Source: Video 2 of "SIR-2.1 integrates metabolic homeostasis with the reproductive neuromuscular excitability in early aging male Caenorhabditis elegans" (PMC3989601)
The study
The authors compare wild-type males with males carrying a null deletion of sir-2.1, which encodes an NAD+-dependent histone deacetylase that regulates metabolism. They study copulation, muscle excitability and metabolism during the first days of adulthood.

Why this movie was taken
It is one of a set of copulation recordings, with Video 1 showing a wild-type male and Video 3 another male of the same genotype and age as here. This one shows a 2-day-old adult sir-2.1(0) male with a mating partner. In the paper's mating observations the partner is a paralysed unc-64(e240) hermaphrodite; this is probably so here, but the caption does not say. Two worms are seen in one greyscale transmitted-light panel with black side borders; no fluorescent marker is described. The male inserts copulatory spicules at the vulva; sperm are stored in his seminal vesicle and leave through the vas deferens and cloacal opening. No label shows which worm is which. Frame interval and scale are not given.

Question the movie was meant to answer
What do the male and his sperm do during copulation at this age and genotype?

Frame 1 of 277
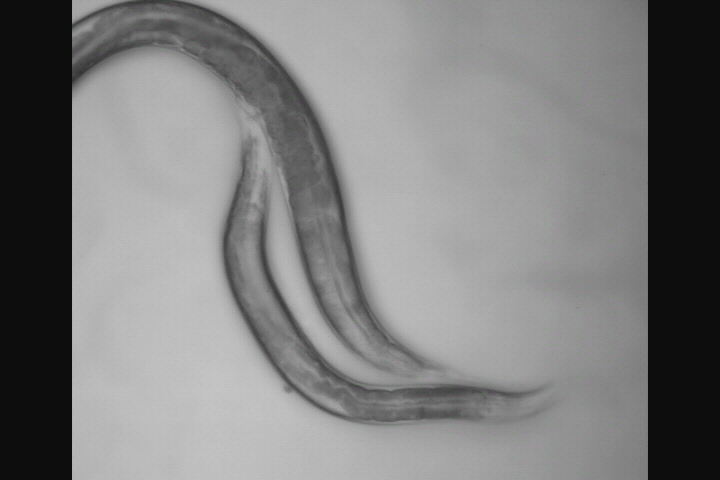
The pair is already coupled or about to be: the thinner worm, almost certainly the male, presses his tail against the inner side of his thicker partner's midbody, where the vulva should lie. His body extends away from that contact to a free, out-of-focus end, presumably his head. The partner is probably a paralysed hermaphrodite, which would leave most of the active movement to him.

In *C. elegans* generally, male sensory neurons locate the vulva, and cholinergic drive then contracts the protractor muscles to push the spicules through it. Insertion normally triggers sperm release: spermatids leave the seminal vesicle, pass down the vas deferens beside the gut and exit through the cloaca into the uterus. Tail posture, spicule muscles and gonad must therefore act in sequence, each depending on excitability and energy supply. Losing the SIR-2.1 deacetylase could disturb either, so this recording asks whether a 2-day-old mutant male can hold the vulva and deliver sperm.

At this moment his posterior body curves smoothly up to the contact, consistent with a held mating posture. Transmitted light shows darker granular tissue, probably largely intestine, and a paler region near his tail, but neither spicules nor a moving sperm column can be resolved. Insertion and transfer remain unproven.

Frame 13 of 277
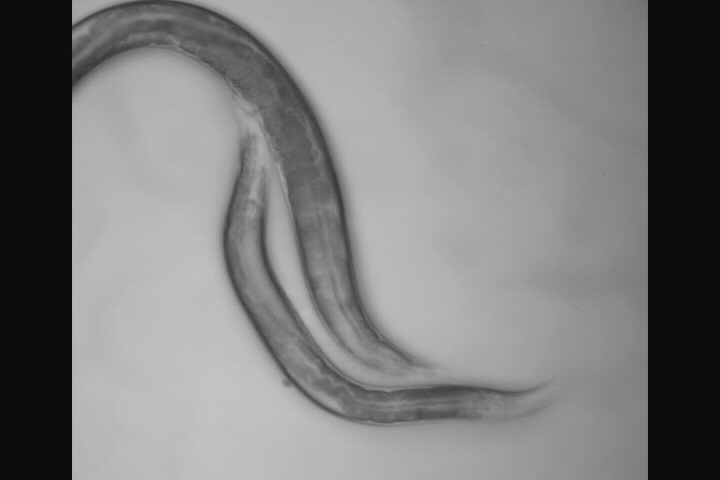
The male is holding his place rather than searching. His tail stays at the same spot on his partner's midbody, and the bend just in front of it keeps its curvature, with no sliding, backing or turning. Male *C. elegans* that have not settled on the vulva generally keep scanning along the partner, so this stillness favours a tail already anchored there, probably through sustained contraction of his posterior body-wall muscles. Spicules gripping the vulva would also explain it, but a pause before insertion would look the same.

Inside him, the boundary between darker granular tissue and the paler zone near the tail does not advance, so there is no visible sign that sperm are moving toward the cloaca. His partner's midbody also stays put, with at most a slight shift of the tapered end, in keeping with paralysis. Without a frame interval, the length of this hold is unknown, and it cannot yet be called a delay.

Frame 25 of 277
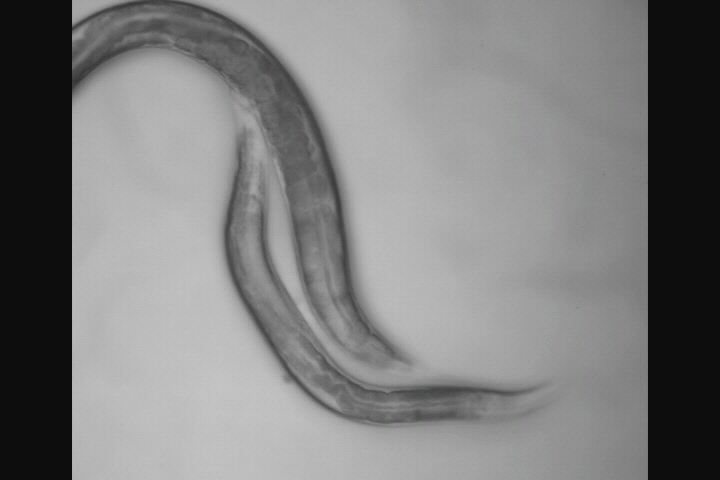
The male keeps his hold while his partner moves, the first mild mechanical test of the contact. Her free tapered end begins to draw back toward the midbody, and by the end of the interval its outer edge kinks, which suggests that her body-wall muscles there have started to contract. Paralysis from *unc-64*, if she carries it, would come from weak transmitter release, and some residual contraction is compatible with that. A tilt of the tip out of focus could account for part of the apparent shortening.

The male's tail stays against the same part of her midbody and shifts slightly together with her, while the rest of his body keeps its bend. This fits anchoring by spicules or firm muscular pressing, without telling them apart. His paler posterior zone shows no progressive displacement of contents toward the cloaca, so sperm release is still not evident.

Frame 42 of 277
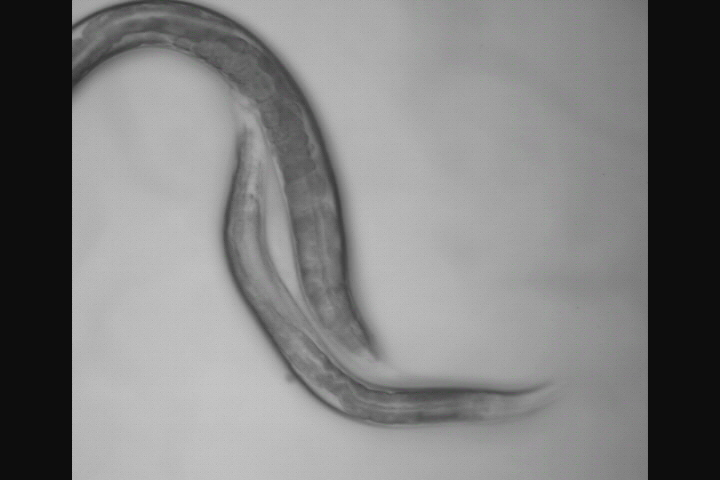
The partner's muscles stay active, and the movement is slow and sustained. Her free tapered end keeps drawing back in small steps and swings toward the male, narrowing the gap between their bodies. If he is at her vulva, the side facing him is ventral, so ventral body-wall muscles are probably shortening there. Weak residual transmission in an *unc-64* animal could produce such slow bending, though a tilt of the tip out of focus would exaggerate the shortening.

The male does not answer by searching or letting go. His tail stays at the same place on her midbody and his body bend barely changes, so the hold survives a longer disturbance, although one that is mostly distant from the contact. The dark granular tissue along his body stays in register, and his pale posterior zone shows no sustained flow toward the cloaca. Sperm release remains undetected, and spicule insertion unresolved.

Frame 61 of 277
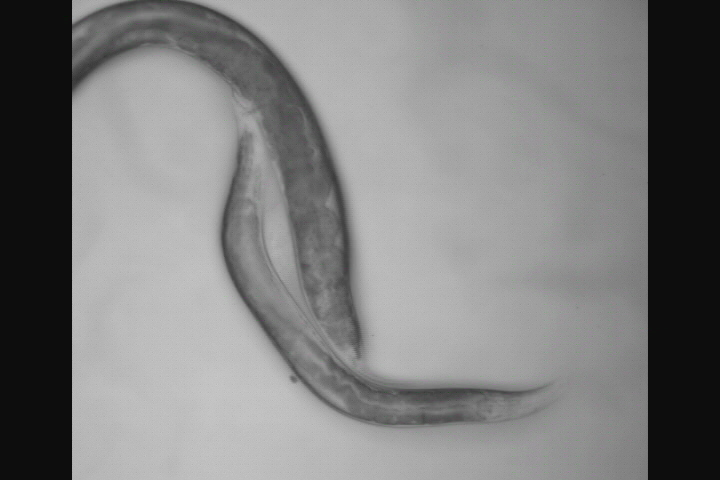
The partner's slow bend continues and then slows: her tapered end swings a little further in toward the male's body, most clearly in the middle of the interval, then nearly stops. Her midbody granules and pale inner line also change appearance. She may have rolled slightly or her contents shifted as muscle shortened, but a focus change sharpens both animals at the same time, so part of this is optical.

The male still neither releases nor searches, so his hold has outlasted this bend as well. Sharper detail shows smooth, even tissue between the wavy granular intestine and the tail, probably seminal vesicle and vas deferens. It ends toward the tail in a rounded border, perhaps the leading edge of stored sperm or simply an organ boundary. That border stays in place, giving no evidence of sperm moving toward the cloaca. Fine strands at the tail contact are clearer but cannot be identified as spicules, so insertion remains unproven.

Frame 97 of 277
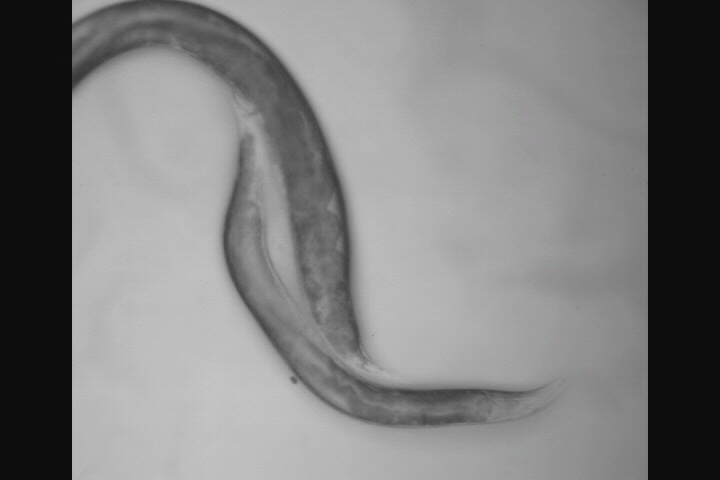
The partner's end is relaxing: the slow bend has stopped and part of the shortening is now reversing. Her tapered end lengthens in small steps, and a fine pale tip comes out along the male's flank, while the neighbouring wall and her midbody barely move. Ventral muscle tone there is probably falling, letting the pressurised, elastic cuticle push the tip back out. The tip returning to the focal plane could look similar, so the earlier "shortening" may have been partly tilt. The narrow, whip-like tip suggests this is her tail.

The male keeps his tail at the same site and his bend unchanged, so his hold has outlasted both phases of her movement. The rounded border of his smooth posterior tissue has not advanced toward the cloaca. If it marks stored sperm, they remain behind it; if it is an organ boundary, its stillness says little. His gut detail softens through focus, and there is still no visible evidence of spicule insertion or transfer.

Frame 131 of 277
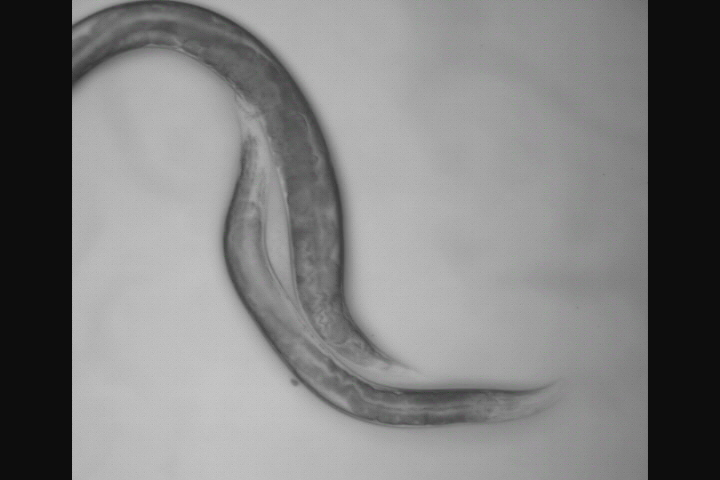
The partner's tail region lets go further: the small creeping extension gives way to a faster straightening about halfway through the interval, then slows. Her outer, probably dorsal, wall loses its kink and curves in smoothly as the tail lies further along the male's flank. Ventral muscle is probably relaxing, with elastic cuticle, dorsal muscle or the male's body guiding the tail into this curve. Her wall moves together with the tip, so the earlier shortening was not just tilt. Another possibility is the posterior body contraction of a defecation cycle, which in *C. elegans* is triggered by intestinal proton release and could persist despite weak synaptic transmission; no expulsion is visible.

The male holds the same site as the gap between their bodies narrows. His gut looks sharper mainly through refocusing, while the rounded border of his smooth posterior tissue stays put, with a pale gap still open just on its head side. Sperm movement toward the cloaca remains undetected, and insertion unresolved.

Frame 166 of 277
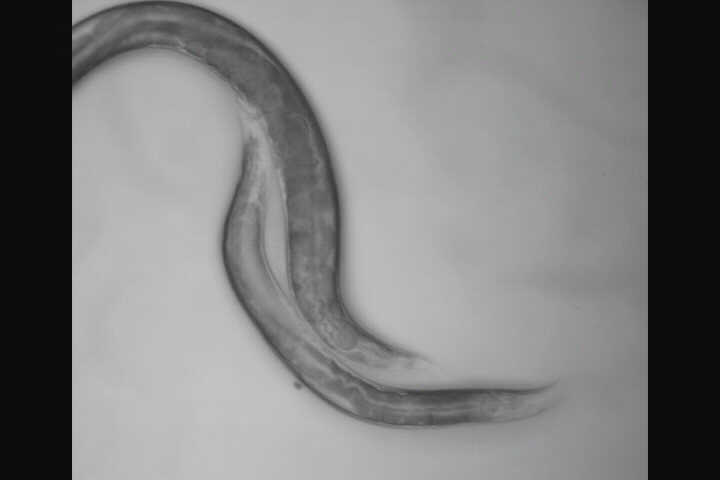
The contents of the male's gonad now begin to move, the first visible sign that ejaculation has started. A pale gap just on the head side of the rounded border closes between about frames 135 and 150, as the smooth grey tissue behind it comes up against the border, and by the end of the interval material is starting to push across it. The gut granules alongside keep their place, so refocusing or a roll does not explain this. The moving material is probably stored sperm with seminal fluid, and the border a valve or a narrowing of the vas deferens; single cells are not resolved.

In *C. elegans*, a valve keeps sperm in the seminal vesicle and normally opens several seconds after spicule insertion (PMC4103683). The flow therefore supports insertion indirectly, although sperm moving without full insertion cannot be excluded.

His tail keeps the same site. The partner's tail lengthens in small steps, probably as its muscle tone keeps falling, with no new contraction that could have squeezed him.

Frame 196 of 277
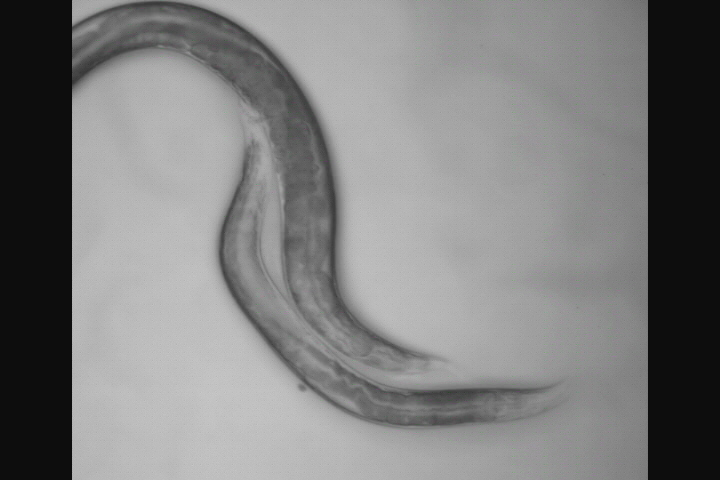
The male's sperm column is probably on the move: a grainy grey front leaves the rounded border and advances toward his cloaca, covering about three quarters of his body width in this interval. It replaces the pale streak that lay on the tail side of the border, and material on the head side shifts tailward behind it. The gut wall beside it does not flow, so this is transport along the gonad, not movement of the whole body. Packed spermatids look evenly grainy in *C. elegans* males (PMC3219595), which fits sperm, though seminal fluid may lead the column. In this species sperm then normally leave through the cloaca about three seconds after moving (PMC4103683); here no exit is seen yet.

The partner's hind body contracts and lets go: the tail tip draws back, then the region springs out fast enough to blur while her midbody stays sharp. The front had already crossed the border before this, so her contraction did not start the flow. A residual twitch or the posterior contraction of defecation would both fit; no expulsion is visible. His tail holds the same site.

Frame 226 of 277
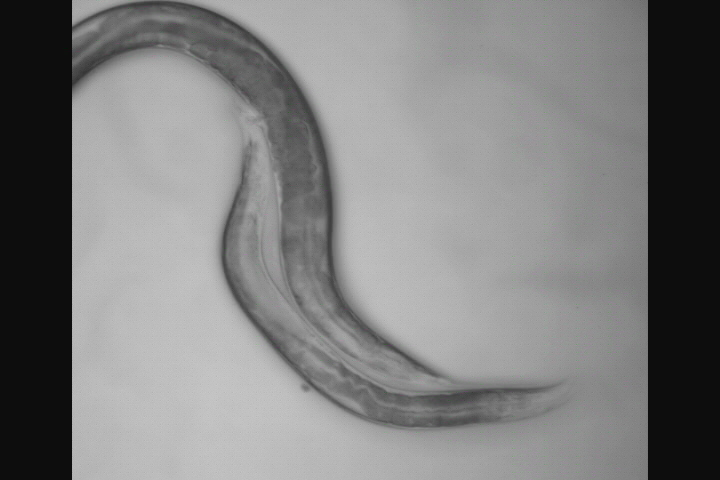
The male's probable sperm column keeps advancing toward the cloaca. Its front moves to a little more than one body width beyond the rounded border, and the part of the gonad on the tail side, pale before, is now filled with fine granules. Tissue on the head side of the border also streams slowly tailward, so the column is being fed from the store behind it. The force could come from contraction of the gonad sheath, from sex muscles or from general body pressure; nothing here reports which. The front has not reached the contact with his partner, and no new pale mass appears in her beside it, so this is movement within the male, not yet a visible transfer.

The partner's tail finishes its rebound and comes to rest against his flank, probably as muscle tone falls while pressure and elastic cuticle restore its length. Her hind gut stretches into streaks, and she has probably rolled slightly. His tail still holds the same site, and her contact triggers no release or searching.

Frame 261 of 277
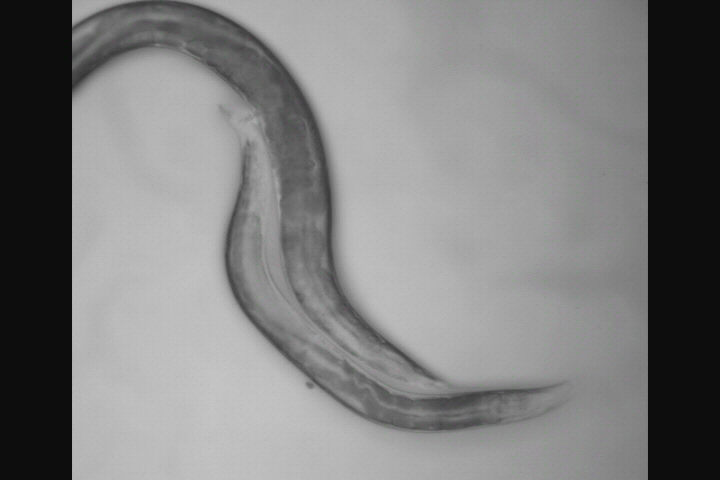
The probable sperm column stalls inside the male. Its front creeps only a little further, to about one and a third body widths beyond the rounded border, and the granules behind it then hold their places. It ends roughly one body width short of the contact, in pale tail tissue where its tip becomes hard to follow. The partner's tissue beside his tail gains no pale mass. In the wild-type recording of this set, pale material visibly fills the partner's body beside the vulva, so delivery here is absent or too small to see. Contracted muscles could be squeezing the exit, or the drive on the column may have faded; neither is shown.

As the flow slows, his tail changes posture for the first time. From about frame 230 a pale, slightly splayed structure projects away from her body wall and persists, while the tail base stays put. It is probably the fan with its rays, or the tail tip, lifting as ventral or ray muscles relax or the tail rolls. He does not back up or search.

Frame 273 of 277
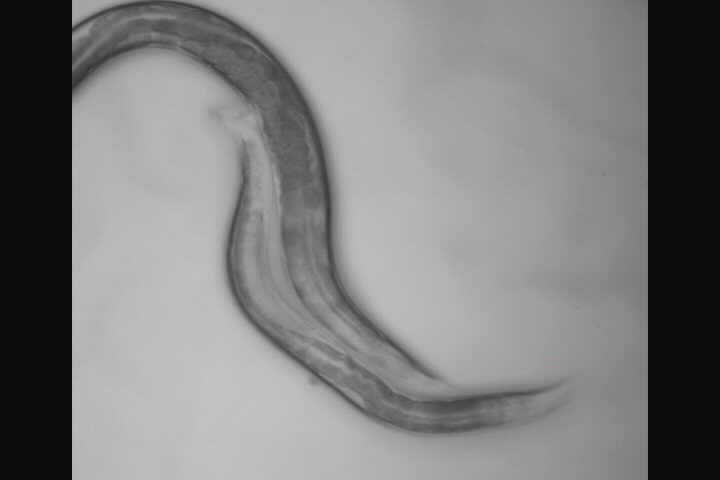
The male's body twitches while his hold persists and the sperm column stays stalled. His flank near the wavy gut and her adjoining hind wall move together fast enough to blur early in the interval; later his posterior body and tail move briefly again. His flank settles slightly closer to his partner, and his gut strands look longer and straighter toward the tail. Small body-wall contractions or a slight roll would explain this, and because the animals press together either one could have started the first movement.

His projecting tail structure reaches further from her wall and softens, consistent with the fan or tail tip continuing to lift or tilt out of focus. The tail base remains at the same site, so this is still not withdrawal.

The granular material beyond the rounded border keeps its place through these twitches. They neither push it on toward the cloaca nor draw it back, and no pale mass appears in the partner. The block, if it is one, lies between the gonad and her uterus, but its cause is not visible.

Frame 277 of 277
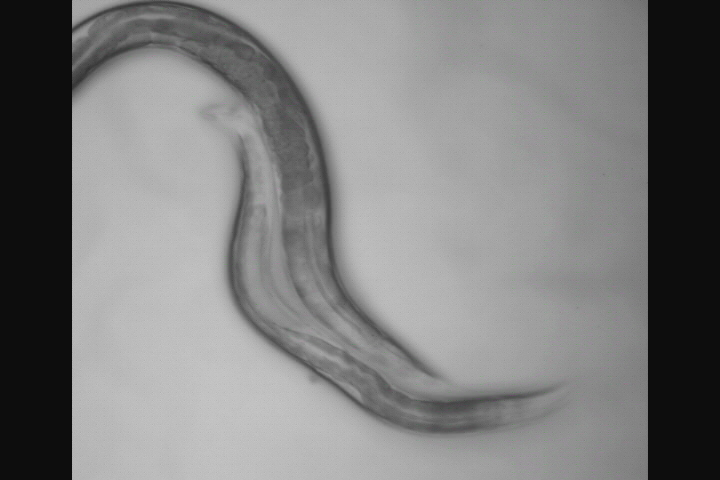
The pair jolts as a unit near the end: the male's flank, his tail and his partner's hind-body wall blur together, then sharpen almost where they began, while her midbody in front of the contact stays still. A small twitch in either animal could do this, since their bodies press together.

The male's tail structure reaches a little further out and now shows a looped outline, which fits a fan or tail tip tilting away from her better than leaking fluid. The adjoining tail wall also lifts slightly, so his pressing has probably weakened further, although he neither withdraws nor searches.

The rounded border shifts slightly tailward with his flank and gut, so this is body movement. The material that had passed it stays on its tail side and is not seen to leave. The recording ends with the pair coupled, sperm probably moved partway toward the cloaca, and no visible transfer into the partner. That is a start of ejaculation without seen delivery; one animal cannot link it to loss of SIR-2.1.

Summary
In *C. elegans*, copulation normally runs from vulva location to spicule insertion, then to sperm leaving the seminal vesicle and finally draining through the cloaca into the uterus. Here the presumed male is already pressed tail-first against his partner's midbody at frame 1 and keeps that site to frame 277, without visible scanning or withdrawal. For the first 130 frames his gonad is still, while her tail region draws back toward him (13–61) and slowly re-extends (75–166).

His gonad then becomes active. A pale gap beside the rounded border closes (135–150), and a grainy front, probably sperm with seminal fluid, crosses the border (about 162–167). It advances tailward by a little more than one body width (to 226), slows, and stalls by about 250 roughly one body width short of the contact. Her hind body contracts and rebounds meanwhile (166–196), after the flow had begun. His fan or tail tip lifts from about 230 as the flow stops, and the pair twitches near 264, 270 and 276. The frame interval is unknown, so none of this converts to seconds.

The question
The movie answers this in part. The male holds a site consistent with the vulva (1–277), and his probable sperm do move toward the cloaca (162–250), so ejaculation starts. The gut and wall beside the front do not flow, which argues against focus or body movement. Delivery is not seen: the column stalls, and the partner's tissue beside the contact shows no lasting change. In the wild-type recording of the set, pale material fills the partner's body beside the vulva. This favours initiation without detectable transfer. It does not prove a block, because spicules, vulva and single sperm are unresolved, the tail end of the column is hard to follow, a small release could be missed in this dark partner, and release could come later. One mutant male cannot show an effect of age or of losing SIR-2.1.

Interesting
1. Sperm movement starts but stops short of the cloaca (162–250). Contracted spicule-associated muscles could squeeze the exit, the drive from the gonad could fade, or insertion could be incomplete. In males with severed spicule tips the valve often opened but sperm rarely passed out of the cloaca (PMC4103683), so the two steps can separate. Confidence in the moving front is high, in its being sperm moderate, in cause low. Dye-labelled sperm with calcium imaging of sex muscles in age-matched wild-type and mutant males, with *sir-2.1* rescue, would test it.

2. The tail margin lifts while the base stays attached (from about 230), just as the flow stops. Spicules may hold the pair after ray-associated or ventral muscles weaken, or the tail may have rolled. Confidence in lifting is moderate, in a link to the stall low. Labelled spicules with imaging of tail muscles would test this.

3. The partner's hind body contracts and rebounds (166–196) after his sperm front has crossed the border. This could be residual neuromuscular activity, a defecation step without visible expulsion, or a response to the male. Confidence in the movement and order is high, in cause low. Timed recordings of the same strain with and without a male, plus intestinal calcium imaging, would separate these.

